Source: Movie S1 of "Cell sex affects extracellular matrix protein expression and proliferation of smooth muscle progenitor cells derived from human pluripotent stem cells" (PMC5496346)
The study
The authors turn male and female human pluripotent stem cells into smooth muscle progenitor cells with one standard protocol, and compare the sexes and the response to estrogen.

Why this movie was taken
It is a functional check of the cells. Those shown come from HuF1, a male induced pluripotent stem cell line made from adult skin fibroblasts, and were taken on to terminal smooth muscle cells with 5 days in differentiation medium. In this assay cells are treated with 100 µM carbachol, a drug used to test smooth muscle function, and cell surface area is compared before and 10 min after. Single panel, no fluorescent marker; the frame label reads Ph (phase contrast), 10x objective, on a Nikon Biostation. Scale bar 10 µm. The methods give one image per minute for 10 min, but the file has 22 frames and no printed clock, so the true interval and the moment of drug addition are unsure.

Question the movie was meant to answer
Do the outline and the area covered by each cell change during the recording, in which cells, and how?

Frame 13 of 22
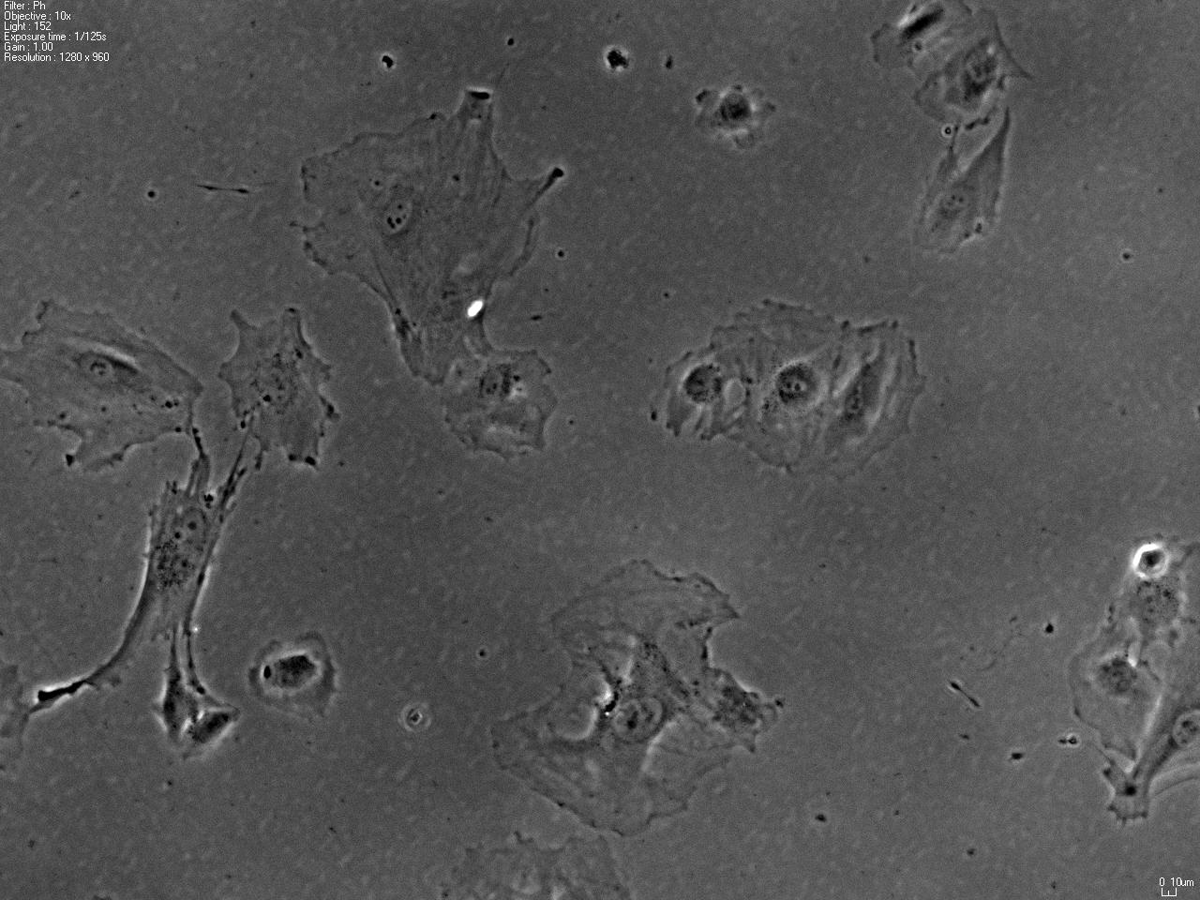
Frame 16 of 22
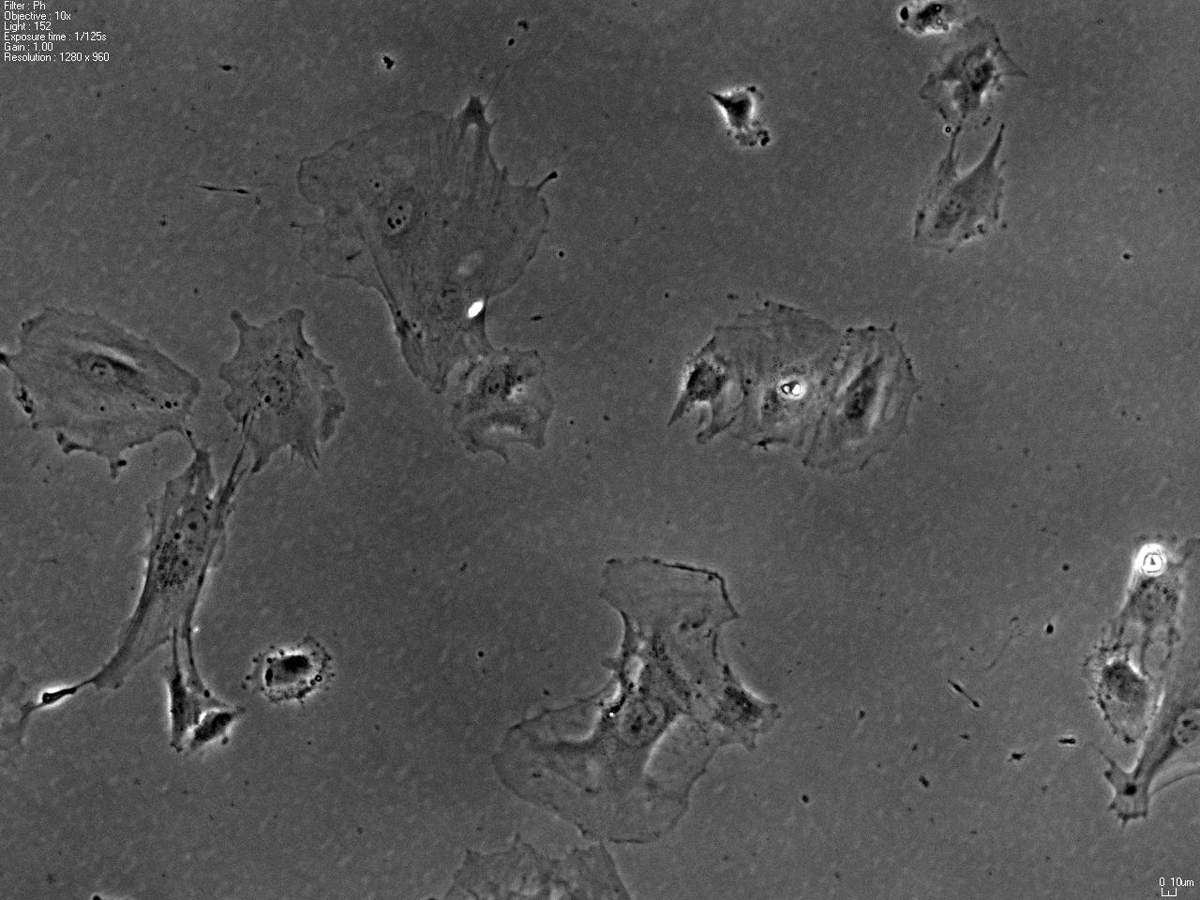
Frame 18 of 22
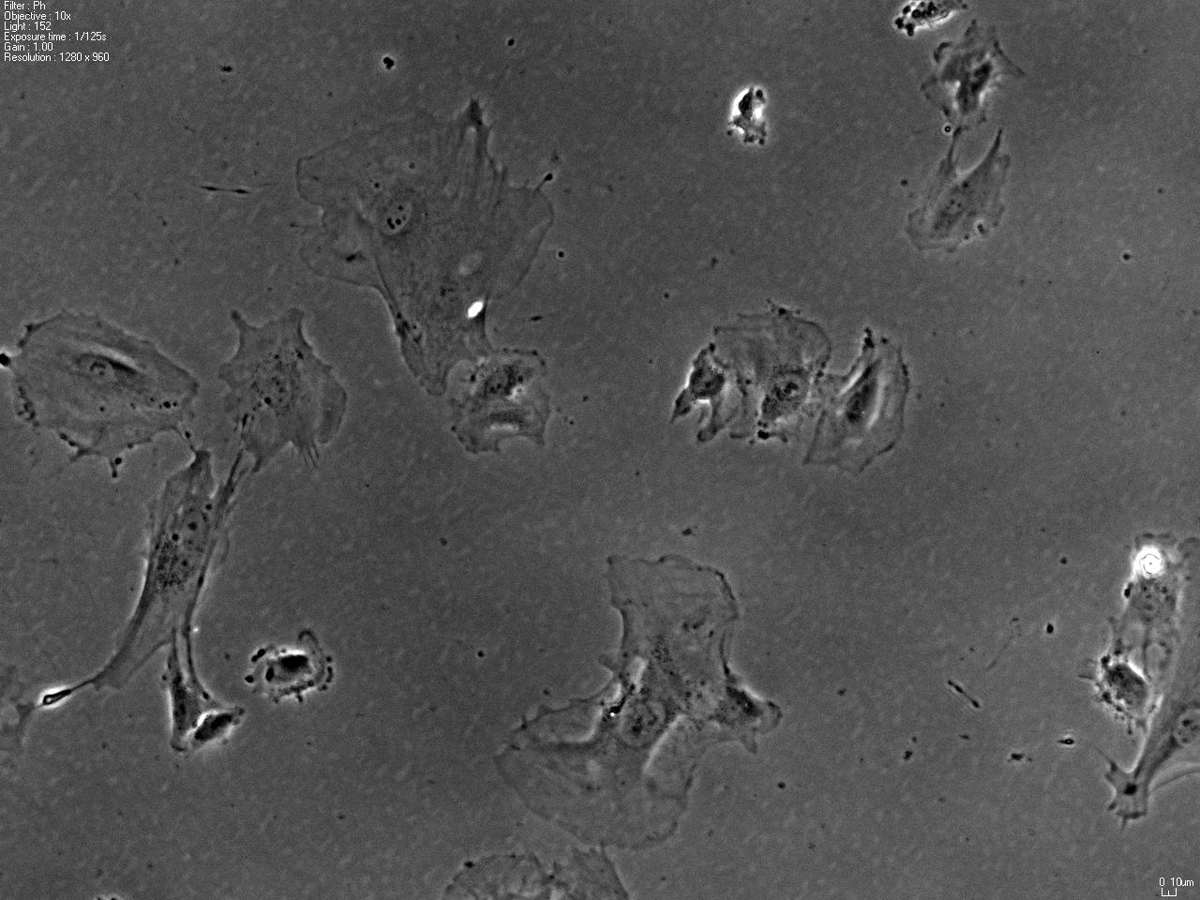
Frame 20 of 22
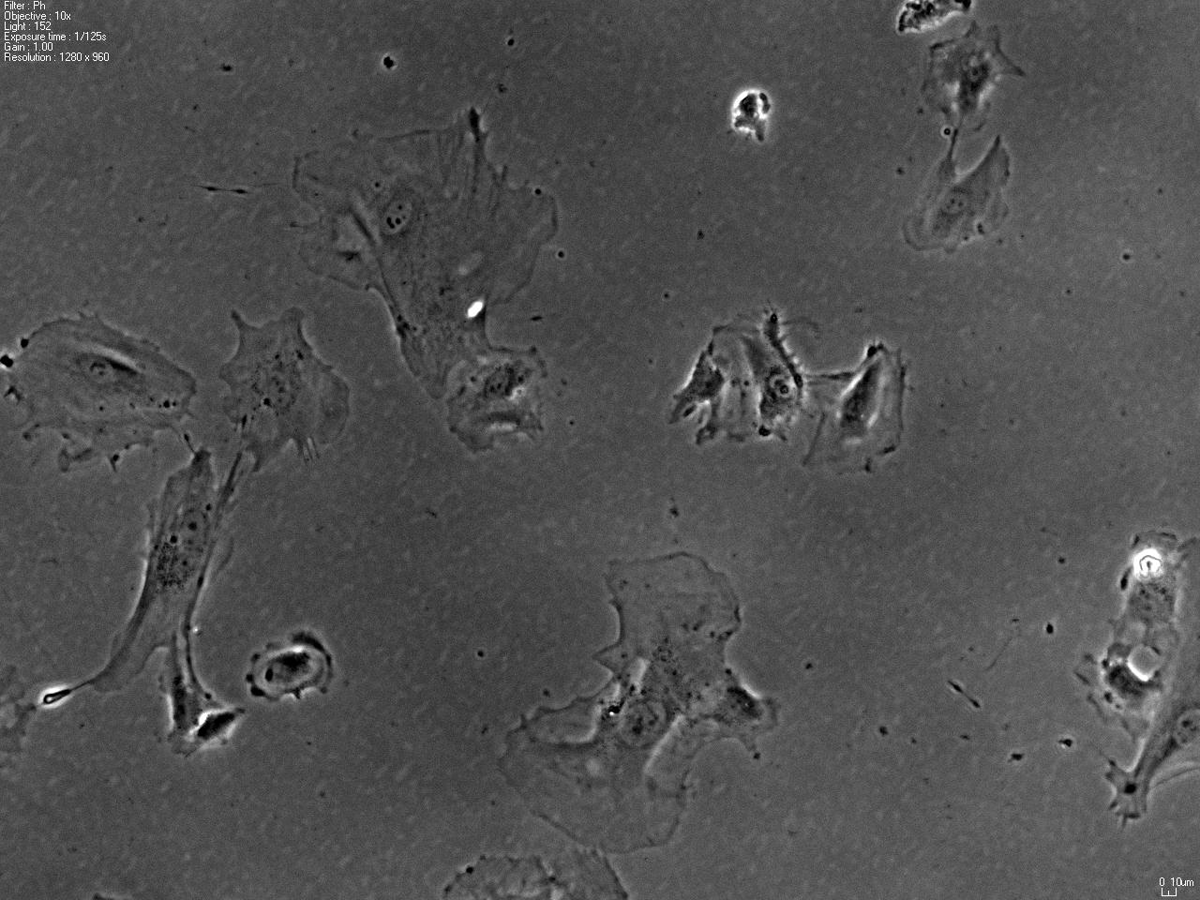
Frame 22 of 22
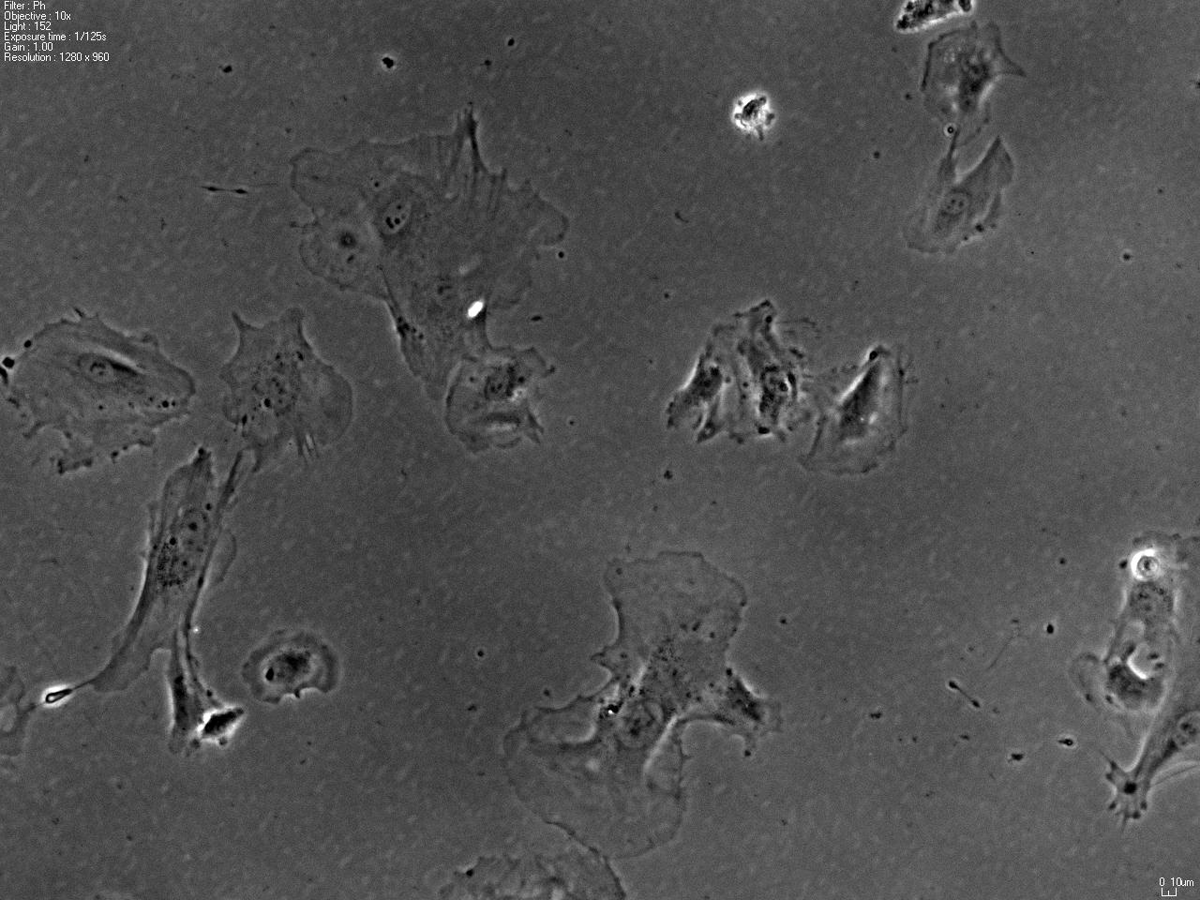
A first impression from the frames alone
After the shared change, edges of several cells switch from smooth lamella to beads or spikes, then recover at different times. Seen: from frame 14 dark beads line the margin of the lower upper-right cell, which hardly shortens, and replace the lamella of the isolated cell. Smooth lamella returns in the upper-right cell from about frame 18 and in the isolated cell from about frame 20; the broad left cell stays spiky to the end. The switch occurs whether or not a cell loses much area, so it may report the stimulus more sensitively than area does. Inference: a transient rise in myosin tension or a pause in lamellipodial protrusion, followed by adaptation. The sharpness shift at 13-14 may exaggerate the beads, but later smoothing at different times in different cells is hard to blame on focus alone.

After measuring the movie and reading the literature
One cell's edge briefly beads, then smooths
In one of nine cells or cell regions scored, a smooth rim broke into dark beads and regrew within about seven frames, just after a step in the recording that may mark drug addition; in the other eight this sequence was absent, incomplete or no stronger than a focus change at the same moment would give.

The tests that would assign a cause (vehicle, atropine, ROCK inhibitor, focus-only series, frame clock) do not exist in this material. What follows concerns appearance only, in one movie.

The first reader reported that three cells switch from smooth margin to beads at frame 14 and recover at different times. Under matched sharpness, 1 of those 3, and 1 of all 9 regions scored, shows bead-then-recover.

That one is the small isolated cell at lower left. For 13 frames it carries a thin ruffling rim with 3-6 round dark spots. At 14 part of the rim is beaded while part stays smooth; by 15-16 beads surround the cell (22-23 spots). Smooth protrusions then appear and merge into a new rim by 20-21, with 4 spots at frame 22. Its area appears to dip and partly return, but that estimate is rough, and edge roughness measured along the same outline showed no step.

Focus was a fair worry. Specks fixed to the dish gain 20-34% contrast from frame 14 at the right and lower left, none at the centre, and relax by 22. The reader argued that later smoothing cannot be focus alone; since focus itself relaxes, that argument does not hold. I matched sharpness three ways: dividing later frames by the speck gain, blurring, and sharpening earlier frames. The small cell passes all three. The lower upper-right cell does not: its bead count falls to the earlier range, although smooth lamella plainly grows from about 18. The broad left cell had beads from frame 1.

Other cells argue against a shared response. The small top cell beads later, rounds and does not recover. The mid-left cell loses dark knobs and spreads. The large top-centre cell does not change. The bottom cell and central cluster rise but fail at least one match. Edge texture is therefore not shown to report the stimulus better than area.

The frame-14 step combines a sideways shift with a focus change, which fits handling or drug addition, but nothing in the file proves it. A drug-triggered retraction with bleb-like edge and respreading is my best guess for that single cell (about 45%); disturbance from added fluid (30%) and spontaneous retraction (15%) remain open. The other two movies have no carbachol.

The paper reports only before/after area. Blebbing driven by another Gq-coupled receptor and blocked by a ROCK inhibitor is published; stem-cell-derived muscle cells fluctuate in area after medium alone. This is a low-interest, single-cell case of a known kind.

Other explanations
1. Mechanical, thermal or osmotic disturbance from adding fluid rather than the drug. For: same frame as the shift and focus step, quick recovery. Against: beads peak at 15-16, and central-cluster cells pull in later, 16-22. About 30%; not separable here.
2. Focus only. For: speck contrast up 20-34%, relaxing over 14-22; accounts for the upper-right cell's bead count. Against: the small cell passes all three matches. About 5% for the small cell; the leading account of the upper-right beading, about 60%.
3. Spontaneous ruffling and retraction. For: margins of the small, broad-left and mid-left cells already changed before 14; only one cell shows the sequence. Against: abrupt onset after 13 quiet frames. About 15%.
4. Cell damage. Fits the top cell, which ends rounded and bright; unlikely for a cell that respreads. About 5%.

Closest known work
Nearest: PMC3443220 (opened): substance P on the Gq-coupled neurokinin-1 receptor causes membrane blebbing, followed by phase contrast and blocked by a ROCK inhibitor. Same: receptor agonist and bleb-like edge. Differs: HEK293 cells, another receptor. What is left as new is only one iPSC-derived smooth muscle cell whose edge beads and recovers within about seven frames, with the drug as cause untested.
PMC9016622 (opened): thrombin induces blebbing in breast cancer cells, with a transient calcium rise.
PMC6449838 (opened): human iPSC-derived smooth muscle cells; area falls with endothelin-1, calcium responds to 100 µM carbachol, and area fluctuates after medium alone. Same assay idea with the control missing here; passages read do not score edge texture.
PMC9485632 (opened): carbachol contracts fibrocyte gels, blocked by tiotropium and blebbistatin; no edge imaging.
PMC3995846 (opened): airway muscle cell area before and after muscarinic agonist, with atropine; detached cells.
PMC5425256 (search abstract only): RhoC-ROCK drives contraction and blebbing.

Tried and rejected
Rejected claims: that several cells switch and recover (1 of 9 regions under matched sharpness), and that edge texture is more sensitive than area (most regions show no switch; the one clear cell also seems to lose area). 
Measurements against: the upper-right cell's beading vanishes on matching. An earlier, wider crop gave it a slightly larger residue (10, 8, 8, 8, 8 against at most 7); the tighter crop does not. Over-sharpening (1.57x) gave 10-20 spots in the small cell's early frames at the loose threshold, overlapping raw values; at the strict threshold 2-6 against 7-10. Central-cluster and bottom-cell rises fail at least one match.
Failed methods: local-variance segmentation ran into background, areas not used; radial edge roughness showed no step, so the bead count, not roughness, carries the result. 
Debris excluded as the main source: a cell-free patch held 0-2 round spots.

